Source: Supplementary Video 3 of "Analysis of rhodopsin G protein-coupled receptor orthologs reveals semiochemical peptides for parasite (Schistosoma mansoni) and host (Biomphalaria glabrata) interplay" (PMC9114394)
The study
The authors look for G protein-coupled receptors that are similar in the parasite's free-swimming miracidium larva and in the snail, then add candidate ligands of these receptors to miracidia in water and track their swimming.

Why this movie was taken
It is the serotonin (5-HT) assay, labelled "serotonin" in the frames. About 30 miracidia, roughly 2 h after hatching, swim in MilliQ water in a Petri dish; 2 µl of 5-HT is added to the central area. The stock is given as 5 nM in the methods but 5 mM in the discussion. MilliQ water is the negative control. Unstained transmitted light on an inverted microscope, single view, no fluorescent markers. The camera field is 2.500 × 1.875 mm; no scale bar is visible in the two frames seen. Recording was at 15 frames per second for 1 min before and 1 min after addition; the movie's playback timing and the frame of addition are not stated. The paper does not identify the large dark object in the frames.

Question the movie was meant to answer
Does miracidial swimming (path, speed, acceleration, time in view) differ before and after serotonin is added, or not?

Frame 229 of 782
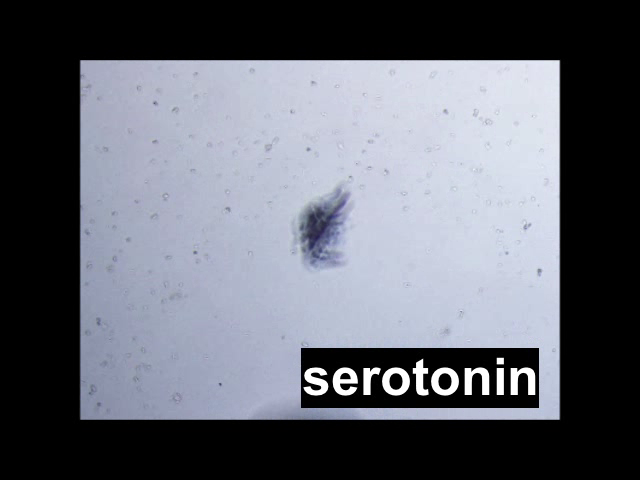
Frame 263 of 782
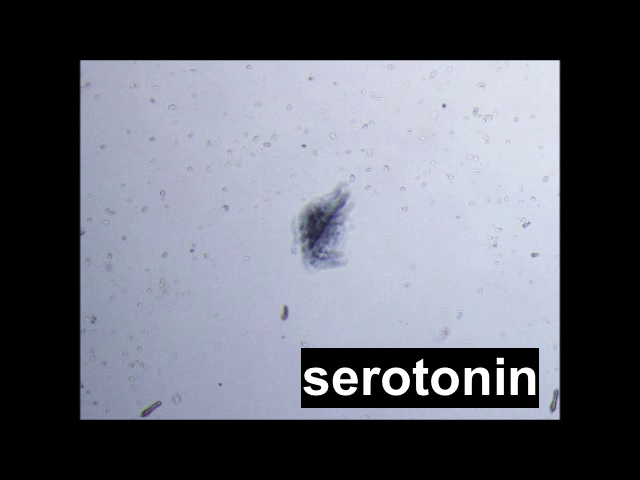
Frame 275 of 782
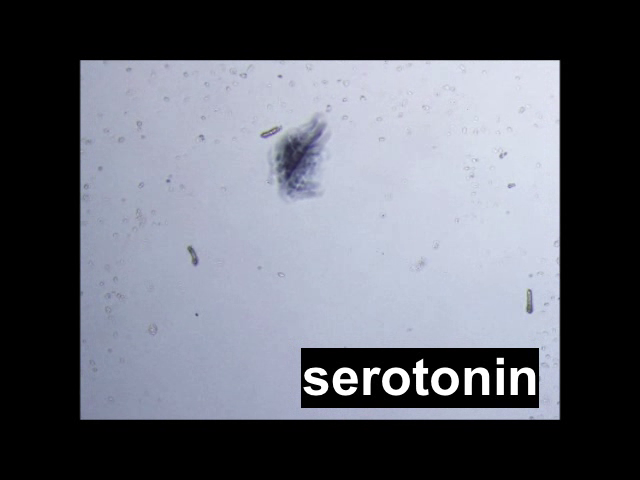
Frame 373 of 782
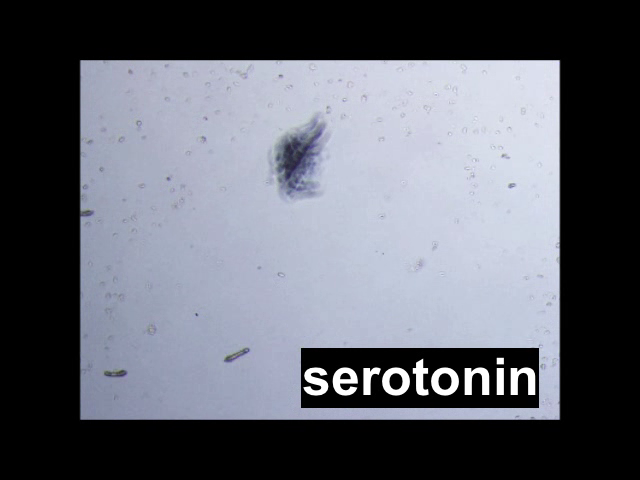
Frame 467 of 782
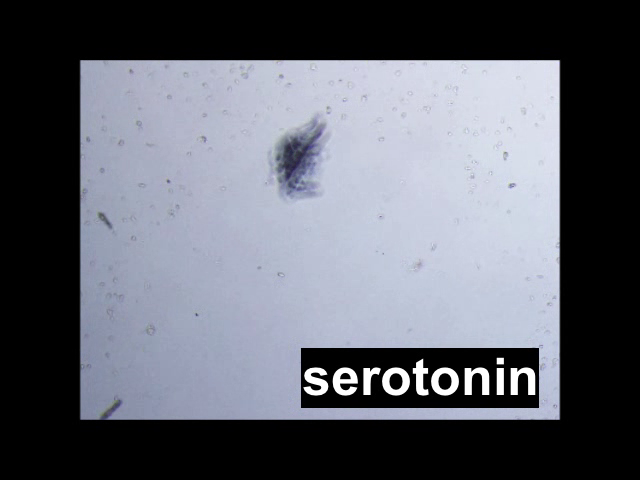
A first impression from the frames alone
Larval density jumps about fivefold within a few frames of the drop, more than slowing can explain. Seen: about 0.4 larvae per frame before the tip and about 2.2 after in still views, with near-continuous occupancy from 235, six frames after the tip withdraws. Arithmetic: density is arrival rate times residence time. A fall in median step from about 0.37 to 0.25 mm/frame lengthens a straight crossing only about 1.5-fold, so arrivals must also rise or paths must become much more tortuous. Inference: turning-based retention, attraction, or water movement bringing larvae in. If frames 1-223 hold the stated minute, six frames is under 2 s, too fast for diffusion to recruit distant larvae, though flow-carried drug or disturbance could act that quickly. The FMRFamide and buccalin movies also fill, so serotonin is not singled out.

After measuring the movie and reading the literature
More larvae in view after a serotonin drop
In the one serotonin movie available, about five times as many parasite larvae are in view within several seconds of the drop, more than slowing alone would give, but without a matching plain-water movie neither serotonin as the cause nor turning back as the mechanism has been tested.

Miracidia are snail-seeking larvae that swim nearly straight until they meet a host cue, then turn more and linger. Do larvae near a serotonin drop become commoner than slowing allows?

What could not be tested comes first: there is no MilliQ movie, no second serotonin movie and no view beyond the frame edge. Cause and mechanism are inference from one recording.

The rise itself is real in that movie (1 of 1). The field holds 0.39 larvae per frame before and 2.19 after, a 5.5-fold step (bootstrap 3.5-9.9) that persists; two detectors agree. It does not come within six frames: occupancy from 235 is apparently one larva looping at the left edge, two are present from 247 and the full level by about 277, 5-12 seconds if the first 217 frames are the stated minute.

Slowing alone does not account for it. Visits lengthen 1.5-1.9-fold while visit number rises 2.8-3.9-fold, depending on the linking gate, and median turn goes from 13 to 43 degrees at the widest gate. Three measurements are unhelpful to a turning account: the step change reverses at narrower gates, straightness barely changes (only two tracks before), and entries are already raised soon after the drop. Many 'arrivals' may be returning larvae, but this is not seen.

Nor is a strictly local crowd shown. Panned fields away from the mark hold 1.07 larvae, fewer than near it but about three times the pre-drop level; the first excursion holds 0.5. There is no pile-up at the mark.

Of the three other movies, FMRFamide and buccalin fill and sulfakinin does not (0.27 to 0.29), although its drop clears a ring. This weighs against delivery alone without excluding it.

The paper partly covers this. File S3 plots time in view 2.05 to 3.15 s (P=0.093) and higher acceleration (P=0.0006); the Discussion says serotonin did not modify behaviour. Number in view is not plotted. File S1 tracks 12 larvae before and 13 after, no rise; 12 x 2.05/60 = 0.41 matches the movie before, but 13 x 3.15/60 = 0.68 is a third of that seen after. Whether this movie was tracked is unstated.

Rising entry counts after an active drop are known: about 4-fold for naive snail water, none for plain water, and turning-based accumulation is established. What is new is only one unreported instance with serotonin. A matched MilliQ drop filmed in a wider field would decide: the same step refutes a serotonin cause; mostly first-time entries would refute retention.

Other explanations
1) Mechanical effect of drop or tip (flow brings larvae in, mixes or lifts them, or a jolt makes them turn): about 0.3. For: tip in field at 219-229; debris thins below the mark (texture 1.22 to 0.6) and off-mark fields are also fuller; no MilliQ movie. Against: the sulfakinin drop clears a ring without filling; the rise lasts hundreds of frames; the paper states MilliQ gave no change. Sulfakinin is another recording with different timing, so not a strict control. Debris texture elsewhere is mixed (right of mark 2.76, 1.51, 3.23; stage moved between).
2) Directed attraction: about 0.1. For: visits up 2.8-3.9-fold, entries raised early. Against: no crowding at the mark; 42% of positions within 50 px of the edge before and after, 43% if uniform.
3) Slowing alone: under 0.05. Visit length rises too little; slower swimming would also lower crossings.
4) Counting or focus artefact: under 0.03. Two detectors agree; larvae are plain by eye.
5) Chance clumping within this movie: under 0.03 (bootstrap lower bound 3.5). Chance between replicates cannot be tested from one movie.

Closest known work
Nearest: PMC6744689 (opened). Same type of assay, camera and 2 µl drop; larvae entering the field rise with susceptible-snail water, not with pH-neutral water, and naive snail water gave about 4-fold. Differs: snail water, not serotonin, and it has the water control missing here.
PMC6358113 (opened): same field size and drop assay, snail peptide P12; counts number in view per unit time; says the application protocol and non-specific peptide did not change the aggregation rate or tortuosity.
PMC12704881 (opened): miracidia accumulate at the edge of a snail-cue gradient by turning more on leaving it; no serotonin drop in the passages read.
PMC13026224 (opened): tracks per minute and duration after other peptides; no serotonin drop data in the passages read.
PMC9589101, PMC5080760, PMC3040701: search hits, not opened.
Left as new: only that one serotonin movie shows such a rise in number in view, unreported by its authors.

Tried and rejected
First detector (area from 60 px) gave 3.41 larvae per frame after the drop, inflated by specks; replaced by rolling background and a larger size cut. Linking at 120 and 150 px broke fast pre-drop tracks and reversed the step change; 180 px preferred, all three reported. Crowding toward or away from the mark: none. A strictly local crowd: not established, since panned off-mark fields are above the pre-drop level and the operator may have steered toward larvae. Late buccalin counts (after about frame 330) rejected as debris-contaminated; the first sulfakinin samples (3,3,3,3,2,1,1) may be a start-up artefact, and without them its pre level is lower, about 0.2. Checks gave no usable numbers (memory or time) and were rerun. Only every second frame was available.

